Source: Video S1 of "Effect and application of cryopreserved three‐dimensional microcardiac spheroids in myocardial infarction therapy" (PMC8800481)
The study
The authors differentiate human pluripotent stem cells into cardiomyocytes, look for a surface protein with which to purify them, make small aggregates of the purified cells, freeze and thaw these, and test them in a rat model of myocardial infarction.

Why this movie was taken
It belongs to the first step, describing the cultures used as the source of cells for the marker search. The text and the frames suggest living cells differentiated from the NKX2.5 eGFP/w human embryonic stem cell reporter line, in which GFP (green) reports expression of NKX2.5, an established marker of cardiac progenitor cells. A single panel is shown: the file starts with a grey transmitted-light view and ends with a green fluorescence view of what looks like the same field. There is no printed clock or scale bar; frame interval, day of differentiation and magnification are not stated. The match to this cell line is inferred, as the caption gives only the video number.

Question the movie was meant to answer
What do the cells in the differentiated culture look like and do over time, and how is the reporter signal distributed among them?

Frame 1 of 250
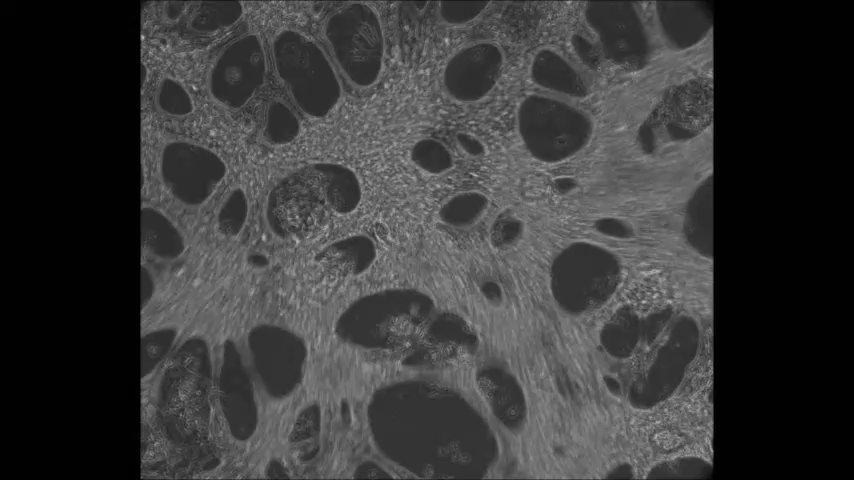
These human embryonic stem cell derivatives have assembled into a continuous, multicellular sheet, pulled into thick bands around rounded gaps. In other cardiac differentiation cultures, Wnt signalling is typically switched on and then blocked to drive pluripotent cells through mesoderm into NKX2.5-positive progenitors and then cardiomyocytes. Those cells build sarcomeres, join through cadherin junctions and gap junctions, and start to beat spontaneously as action potentials spread and calcium enters. The reporter line, if correctly inferred, places GFP under control of NKX2.5, so the later fluorescence view should show which cells took the cardiac path; this transmitted-light view cannot tell them from fibroblast-like or other mesodermal cells.

At this moment the sheet is dense and under tension, probably from actomyosin contractility, and part of it is probably moving. The lower and right-hand tissue is drawn into parallel streaks and the gap rims there are smeared the same way, while the upper-left and central cells are sharply cobbled. Motion during the exposure explains that better than cells lying parallel, because a still sheet of aligned cells would keep crisp rims. The gaps themselves are smooth and rounded, as expected where a cohesive tissue pulls against its attachments and retracts from the dish. Some gaps hold patches of flat or granular cells, which may have stayed behind or migrated in. A single frame cannot show beating; rhythmic shortening would be the functional evidence for coupled cardiomyocytes.

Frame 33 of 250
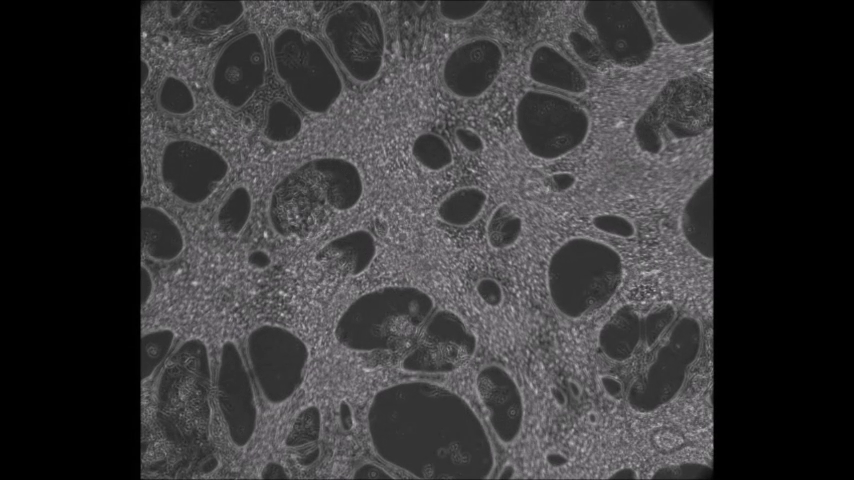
The sheet is beating: its cells shorten together, then relax, so it contains electrically coupled, contracting cardiomyocytes. It is still recoiling at the start, rests around frames 5 to 7, creeps slightly inward until 13, is pulled hard from 14 to 22, and springs back by 26. It lies at rest around 29 to 31, and at 33 a slow inward movement has begun again. Gaps narrow and shift during the pull, one small gap right of centre almost closing, then recover, so this is elastic deformation rather than migration or tearing. The centre loses roughly a tenth of its area at the peak.

At rest the cells look cobbled, with only weak alignment along the direction of pull.

The upper centre moves first, around frame 14, while much of the lower sheet stays sharp; by 20 to 22 the upper centre has nearly returned and the centre, right and lower sheet are displaced most. The lower sheet is even stretched slightly while the centre shortens. That sequence fits a spreading action potential, with calcium release driving actomyosin shortening, although uneven anchorage could also contribute. The tissue around the upper-left gaps moves least, perhaps because it is better attached or less contractile. Non-contractile neighbours may simply be dragged along.

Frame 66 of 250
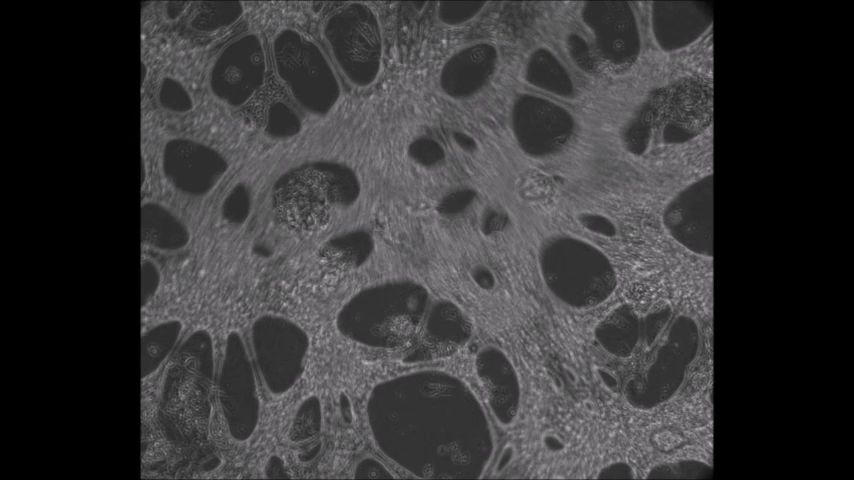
The cardiomyocyte sheet completes one beat and enters the next, with similar deformations at frames 39 and 61 and again at 44 and 66. Together with the earlier pull, this gives a steady cycle of about 22 frames, as expected if one dominant spontaneous pacemaker region drives coupled cells. The real rate cannot be given without the frame interval.

Each contraction draws the right and lower sheet inward and upward, toward the centre, while the upper-left tissue again moves least. Around frame 43 the centre is most shortened and the lower sheet is slightly stretched. By 48 the upper centre has returned to its resting size, and only now does the lower right shorten, to about 6% below its resting area. Passive recoil could return stretched tissue to rest but would not readily carry it below that, so this delay is better explained by later activation, as when an action potential travels from cell to cell. By frame 55 the whole sheet is back near its rest shape, probably as calcium is cleared and stretched attachments recoil.

Beside the small gap right of centre, a granular cell clump stands out with each contraction and is masked by cobbled texture at rest. It stays in place while the sheet and the gap slide past it, so it probably lies in another, independently anchored layer rather than being tissue bunched by the beat.

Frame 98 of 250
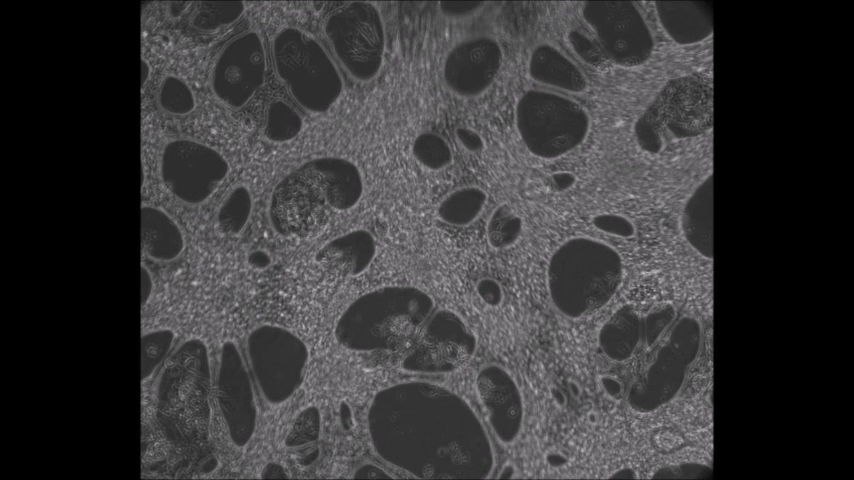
The cardiomyocyte sheet finishes one beat, fires another, and by frame 98 is starting a further one. The cycle holds at 21 to 22 frames, which fits a single dominant pacemaker. The beats are alike but not copies: their spacing has eased from about 23 frames early in the recording to about 21, so rhythmic tissue explains the regularity better than a looped clip.

The sheet is closest to rest at frames 74 and 95, with the small gap beside the granular clump wide open from 71 and 93. By 77 and 98 that gap is already narrowing and the upper centre streaks with motion, while the lower sheet is sharp. The pull deepens through 82 and nearly closes the gap by 87.

The upper centre shortens first and recovers first, and the centre and right follow. At 70 the lower right is still shortened, to below its resting area, after having been stretched earlier in the same beat. This favours activation spreading from the upper side over delayed recoil alone, but only voltage or calcium imaging could locate the pacemaker.

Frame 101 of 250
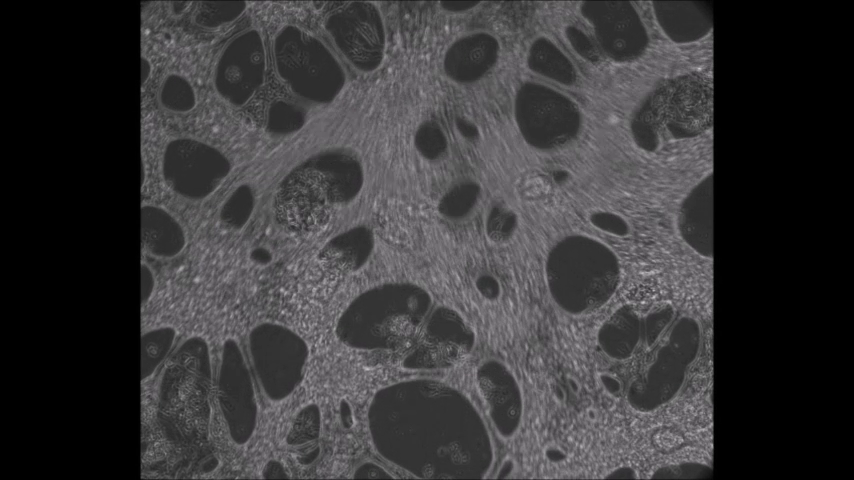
The cardiomyocytes launch the fifth contraction of the recording, confirming the onset at frame 98. The sheet shows no further change up to 100, then is pulled hard by 101, as expected when an action potential triggers calcium release and many coupled cells shorten almost together.

The motion streaks converge on the upper centre: tissue below is drawn upward, the right side leftward, and the left side rightward. Gaps near this focus shift and narrow while the lower right stays sharp. The same place led the earlier beats, so early shortening there, pulling on still-relaxed neighbours, is the likeliest cause, though stronger contraction or weaker anchorage could add to it. The upper-left tissue is also drawn slightly inward.

The granular clump beside the small gap, and another patch left of centre, stay sharp and in place within the blurred sheet, which supports a separate, less mobile layer. The cell mass inside the large left-hand gap also stays sharp and fixed as the rim blurs, so it is probably anchored independently.

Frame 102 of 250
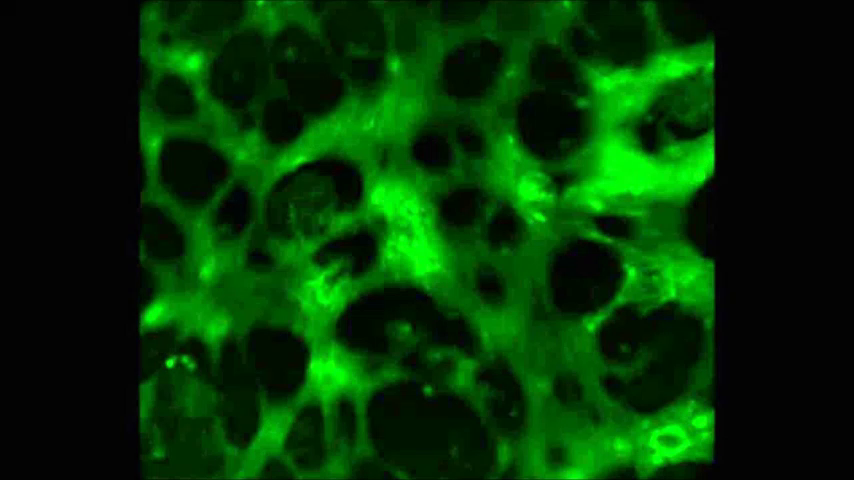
The beating sheet now shows its reporter: if the line is NKX2.5-eGFP as inferred, GFP marks most of the sheet, so the contractile tissue is largely of cardiac lineage. The same gaps identify the field, but the jump is a switch of imaging mode, not cells turning on the gene within one beat.

Expression looks uneven. GFP is strongest in a broad right-hand band, a strip left of centre and several patches, and weaker across much of the remaining sheet. Thicker tissue, focus and near-saturation could contribute, so brightness is not a direct measure of NKX2.5. The brightest areas also do not simply match the upper-central contraction focus.

The granular clump and the patch left of centre are bright, so even if in a separate layer, they are probably cardiac-lineage cells too. The masses inside the large left-hand and right-hand gaps are dim, and thin strands crossing the lower-right gap nearly vanish; these are probably low-NKX2.5 or non-cardiac cells, or too thin or out of focus.

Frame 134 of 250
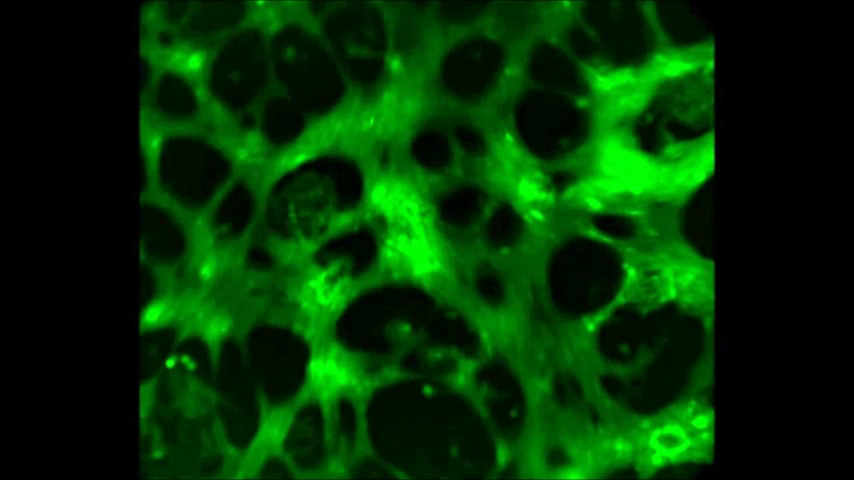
The cardiomyocyte sheet looks still here, but it is probably beating within each fluorescence image. The picture changes only about every 13 to 14 frames, against every 3 in transmitted light, so if playback is comparable each exposure gathers light over much of a 22-frame beat and averages it. The tissue shows this averaging: GFP is drawn into streaks along the paths the sheet travelled in transmitted light, only where it travelled far, and gap edges swept by the beat are softened. Resting cells in transmitted light were only weakly aligned that way, so the streaks are probably mostly smeared movement, with some real alignment possible. The granular clump and the patch left of centre, which did not move with the sheet, keep finer detail.

Small shifts between the images, around frames 116 and 130, are about a tenth of a full displacement and follow the pattern of the beat, as expected if each exposure samples it at a different phase. The stillness is therefore no evidence that coupling or pacemaking failed. NKX2.5-GFP keeps its regional pattern, as expected of a stable reporter that marks lineage rather than each beat's calcium signal.

Thin GFP-positive walls separate the upper-left gaps, and the mass in the large left-hand gap contains faint threads, so it is weakly GFP-positive or has labelled cells over or under it.

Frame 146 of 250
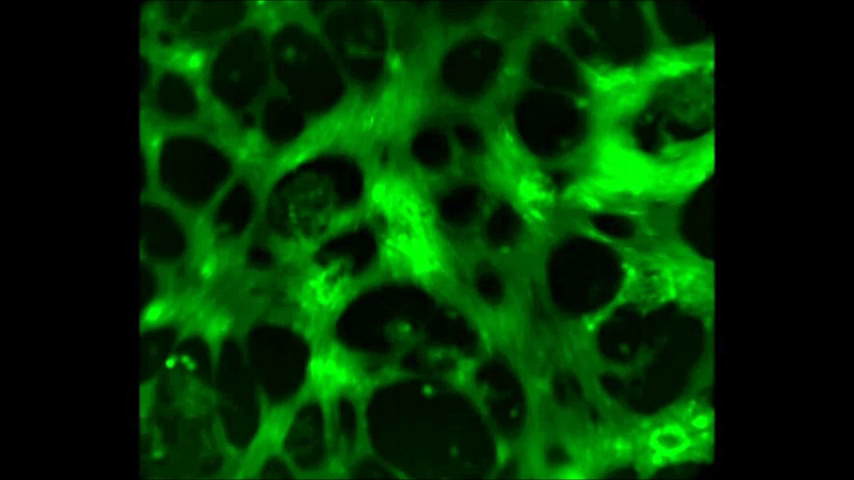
The cardiomyocyte sheet is drawn slightly toward the upper centre, in the pattern of its transmitted-light beats, when a new fluorescence image appears around frame 144. Tissue right of centre moves leftward and a little upward, the lower sheet moves upward and the left-hand sheet edges rightward, while the upper-left gaps hold nearly still. Such a converging shift is hard to explain by stage drift, which would move everything the same way.

The displacement is about a tenth of that in a full beat. It probably reflects an exposure that caught more of the shortened phase than the one before, so it neither measures the strength of a contraction nor marks its onset.

This argues against a single held fluorescence image and for continued beating. The moving tissue carries the reporter, linking NKX2.5-GFP expression with movement, although neighbours could be dragging it. The GFP pattern itself stays stable, as expected of a lineage reporter.

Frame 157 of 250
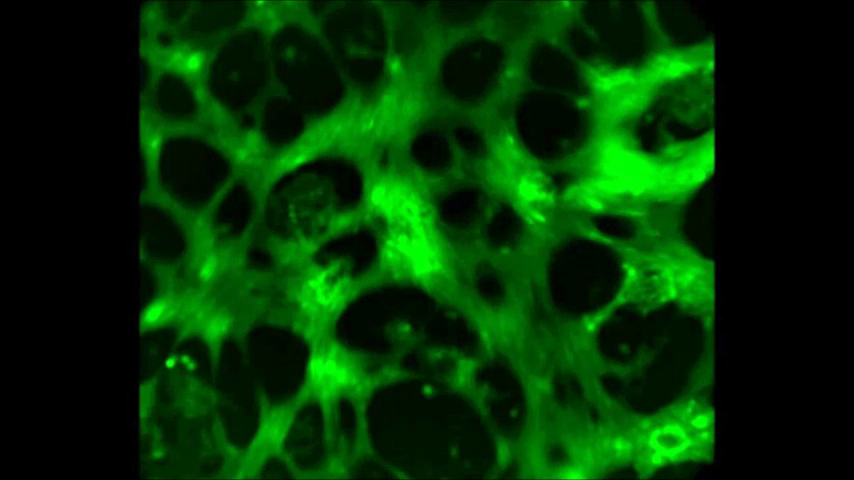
The cardiomyocyte sheet lies closer to its relaxed shape in the image that appears at frame 157, so the shift at 144 was reversible, as expected of beating rather than lasting rearrangement. Tissue right of centre has moved rightward and downward, the upper centre has dropped most, and the left-hand sheet has eased outward, while the lower sheet changes little. The whole pattern is the reverse of the inward pull, which argues against stage drift.

The displacement is far smaller than in the transmitted-light beats, as expected if this exposure simply averages in more of the relaxed phase than the last. It therefore does not show a weak or local twitch, and it cannot give amplitude or rate. In each beat, calcium clearance would let crossbridges detach and stretched neighbours recoil.

The NKX2.5-GFP pattern moves with the tissue without visibly changing, consistent with stable reporter protein rather than a calcium signal.

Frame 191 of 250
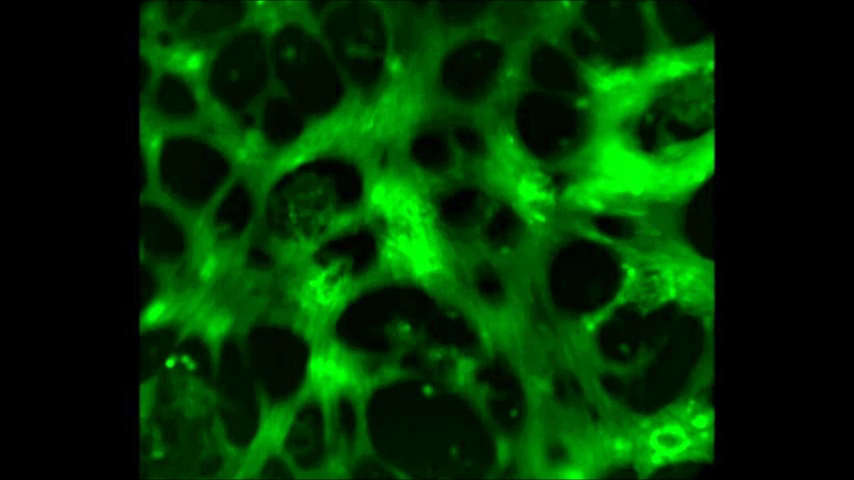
The cardiomyocyte sheet continues to shift slightly from image to image between frames 157 and 191, in ways that match different phases of its beat. The image from about 171 is drawn up and toward the upper centre, as in an early pull. In the image from about 184 the upper centre has dropped back while the right and lower sheet remain drawn in, the order seen late in each transmitted-light beat. The gap beside the granular clump never closes, but in an exposure that averages much of a beat no single closed state would be expected.

This span exceeds the earlier 22-frame cycle, yet only two new images appear in it, so the lack of a visible beat says little about whether beating has slowed or weakened. Spread of activation from the upper centre would explain the two patterns.

NKX2.5-GFP keeps its uneven distribution without obvious fading, including the strong right-hand band and a bright ring of tissue around a dim centre at the lower right. This fits stable reporter protein, with differences between regions set by expression or tissue thickness.

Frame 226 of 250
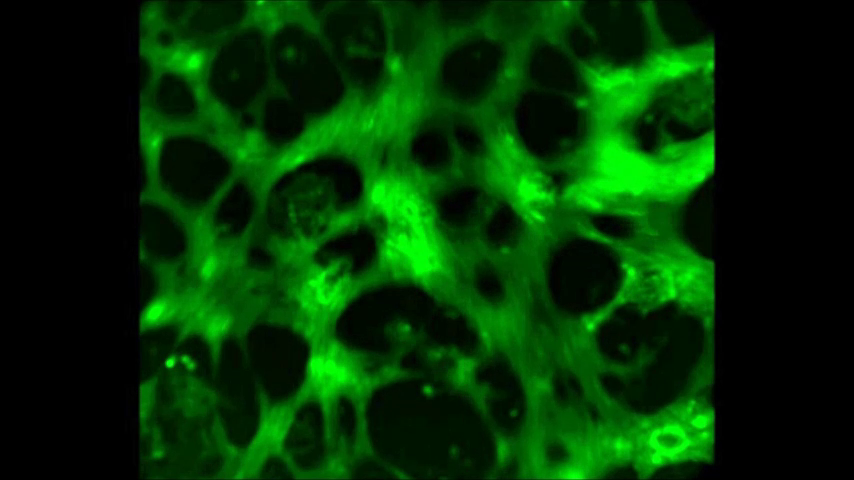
The cardiomyocyte sheet is still shifting slightly with each new fluorescence image, so it is probably beating on. Around frame 199 it lies near its relaxed shape; around 212 the upper centre, right and lower sheet are drawn inward together; and at 226 the upper centre has dropped back while the right and lower sheet are still pulled up and left. This repeats the order of a transmitted-light beat, with the upper centre leading, although these images come too far apart to belong to one contraction.

The gap beside the granular clump stays open, and the GFP-positive streaks around the slit-shaped gap stay crisp across their width. That does not argue against beating, because tissue moving back and forth along one line smears along that line and keeps its edges. No full-sized beat has appeared since frame 102, but averaged exposures would hide it, so slower pacemaking or weaker calcium release need not be invoked.

NKX2.5-GFP keeps its regional pattern and shows no obvious fading, so the reporter continues to mark cardiac-lineage tissue and cannot report each beat.

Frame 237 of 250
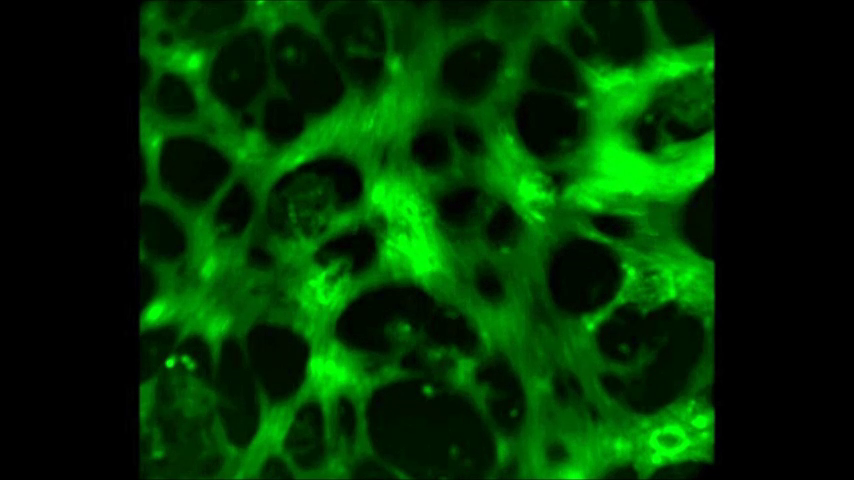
The cardiomyocyte sheet shows no change from frame 226 to 237, because the same fluorescence image is held throughout. The tissue between the slit-shaped gap and the large lower-right gap, its GFP-positive streaks and the open gap beside the granular clump all stay exactly where they were, with the right and lower sheet still drawn slightly inward.

This stillness therefore says nothing about contraction, resting tension or attachment. NKX2.5-GFP also keeps its uneven pattern, which maps cardiac-lineage tissue but not whether those cells are electrically active.

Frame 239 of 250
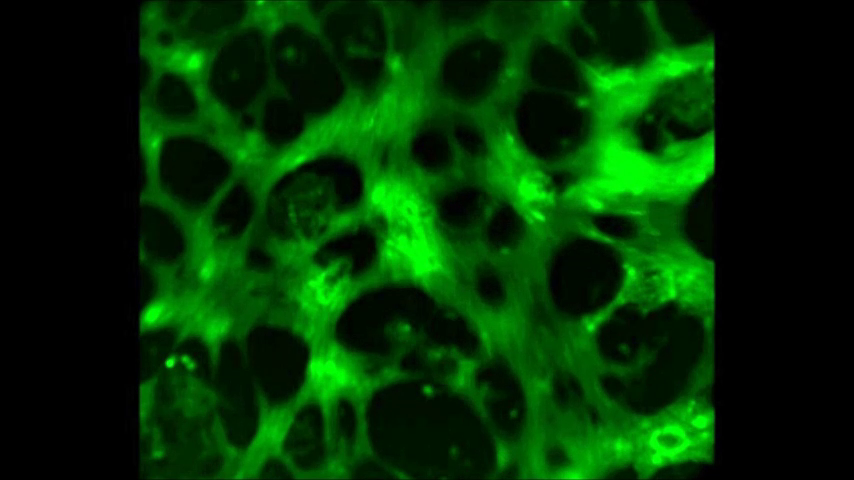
The cardiomyocyte sheet lies closer to its relaxed shape in the new fluorescence image that appears at frame 239. The right-hand tissue, with the round and slit-shaped gaps and the GFP-positive streaks beside them, has moved rightward, and the lower sheet has moved downward, while the upper-left and upper-centre tissue barely changes. This reverses the late-beat pull held since frame 226, in which the right and lower sheet were still drawn in.

The step looks abrupt because one long exposure replaces another, so its speed is not that of the cells relaxing. It probably means that this exposure averages in less of the shortened phase, as continued beating would produce; it is neither a separate weak twitch nor a measure of rate. NKX2.5-GFP keeps its regional pattern, consistent with movement of labelled tissue rather than changed expression.

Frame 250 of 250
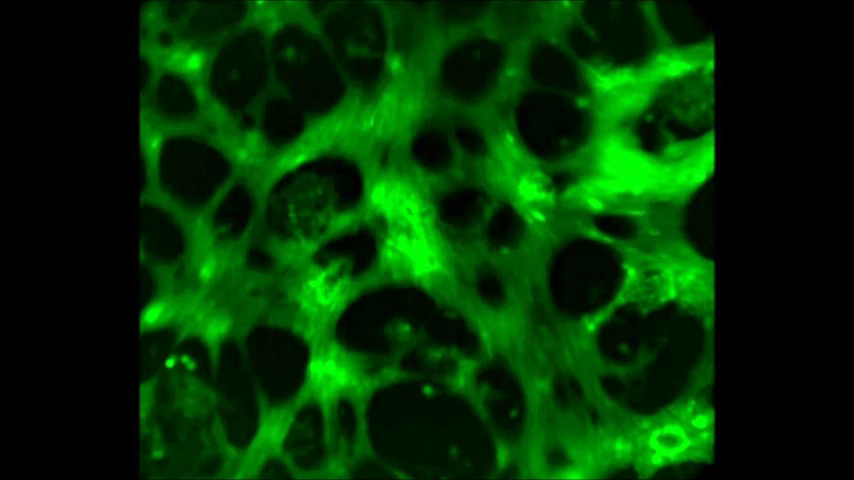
The cardiomyocyte sheet ends the movie in the shape it showed at frame 239, because the same fluorescence image is essentially held to frame 250, with only a little more detail emerging. The round and slit-shaped gaps keep their places and the gap beside the granular clump stays open, so this interval adds no evidence about contraction or relaxation.

Across the movie, individual beats are resolved only in transmitted light, and NKX2.5-GFP distribution only in fluorescence. The two views share the same gaps, and the GFP image bears the marks of motion: streaks along the beat's path and small image-to-image shifts in the beat's pattern. They therefore place contraction in a largely GFP-positive sheet that probably kept beating, but do not show which individual cells generate force. The reporter's uneven, steady pattern to the last frame probably reflects differences in expression and tissue thickness. Whether the beat rate changed under fluorescence cannot be settled from such long exposures.

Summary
Cardiomyocytes in this culture form a continuous sheet around rounded gaps, and the sheet beats spontaneously. In transmitted light (frames 1–101) it is pulled mainly toward the upper centre, then recoils elastically, about once every 22 frames, the spacing easing from about 23 to 21. Pulls begin near frames 14, 37, 59, 80 and 101; the beats are alike but not copies, so the clip is not simply looped. The upper centre shortens first, then the centre and right. The lower right is first stretched, then shortens below its resting size as the upper centre recovers. Action potentials probably spread that way through gap junctions, releasing calcium that drives sarcomere shortening. Upper-left tissue moves least.

From frame 102 the view switches to fluorescence. If the line is NKX2.5-eGFP as inferred, most of the sheet is of cardiac lineage, with uneven GFP that stays stable to frame 250. The sheet looks still, but each image lasts about 13–14 frames and probably averages much of a beat. GFP is streaked along the paths of the earlier motion, and small shifts from image to image follow the pattern of the beat. The sheet therefore probably kept beating. Without a frame interval no real rate can be given.

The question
The movie answers it in part. The cells form a dense, cohesive sheet that beats together, shown clearly in frames 1–101, especially 14–26, 37–48 and 59–71. Frames 102–250 clearly show the inferred NKX2.5 reporter across most of that sheet: strongest in a right-hand band, a strip left of centre and several patches, weaker elsewhere and faint in most cell masses inside the gaps. Thickness, focus, near-saturation and motion smear limit any reading of expression level or cell alignment. The shared gaps and the motion marks in GFP link labelled tissue with beating tissue, but single beats and GFP are never resolved together. The movie cannot show which individual cells generate force, what fraction are cardiomyocytes, or whether they are pure.

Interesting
First, shortening seems to travel from the upper centre to the lower right within about a third to a half of a cycle, and its starting region is not the brightest in GFP. I am fairly confident of the order, less so that it maps electrical conduction, since anchorage and stiffness also shape strain. Voltage or calcium imaging with force mapping could separate these; pacing from the opposite side should reverse the order if activation sets it.

Second, some cells do not move with the sheet. A granular clump beside a small gap and a patch left of centre stay in place while the sheet slides past; both are GFP-bright. The mass in the large left-hand gap also stays put but is dim. The bright ones may be cardiac-lineage cells in a separately anchored layer, adding to local brightness; the dim one may be stromal or endodermal. I am confident they stay put, not of their identity. Confocal staining for troponin T, vimentin and SOX17, with calcium imaging, would test this.

Third, a ring of GFP-bright tissue surrounds a dim centre at the lower right, matching a rounded structure in transmitted light. It could be a lumen, or cardiac cells wrapping another cell type. I am confident of the ring, not its identity. Confocal sections with lumen, endothelial and cardiac markers would tell.

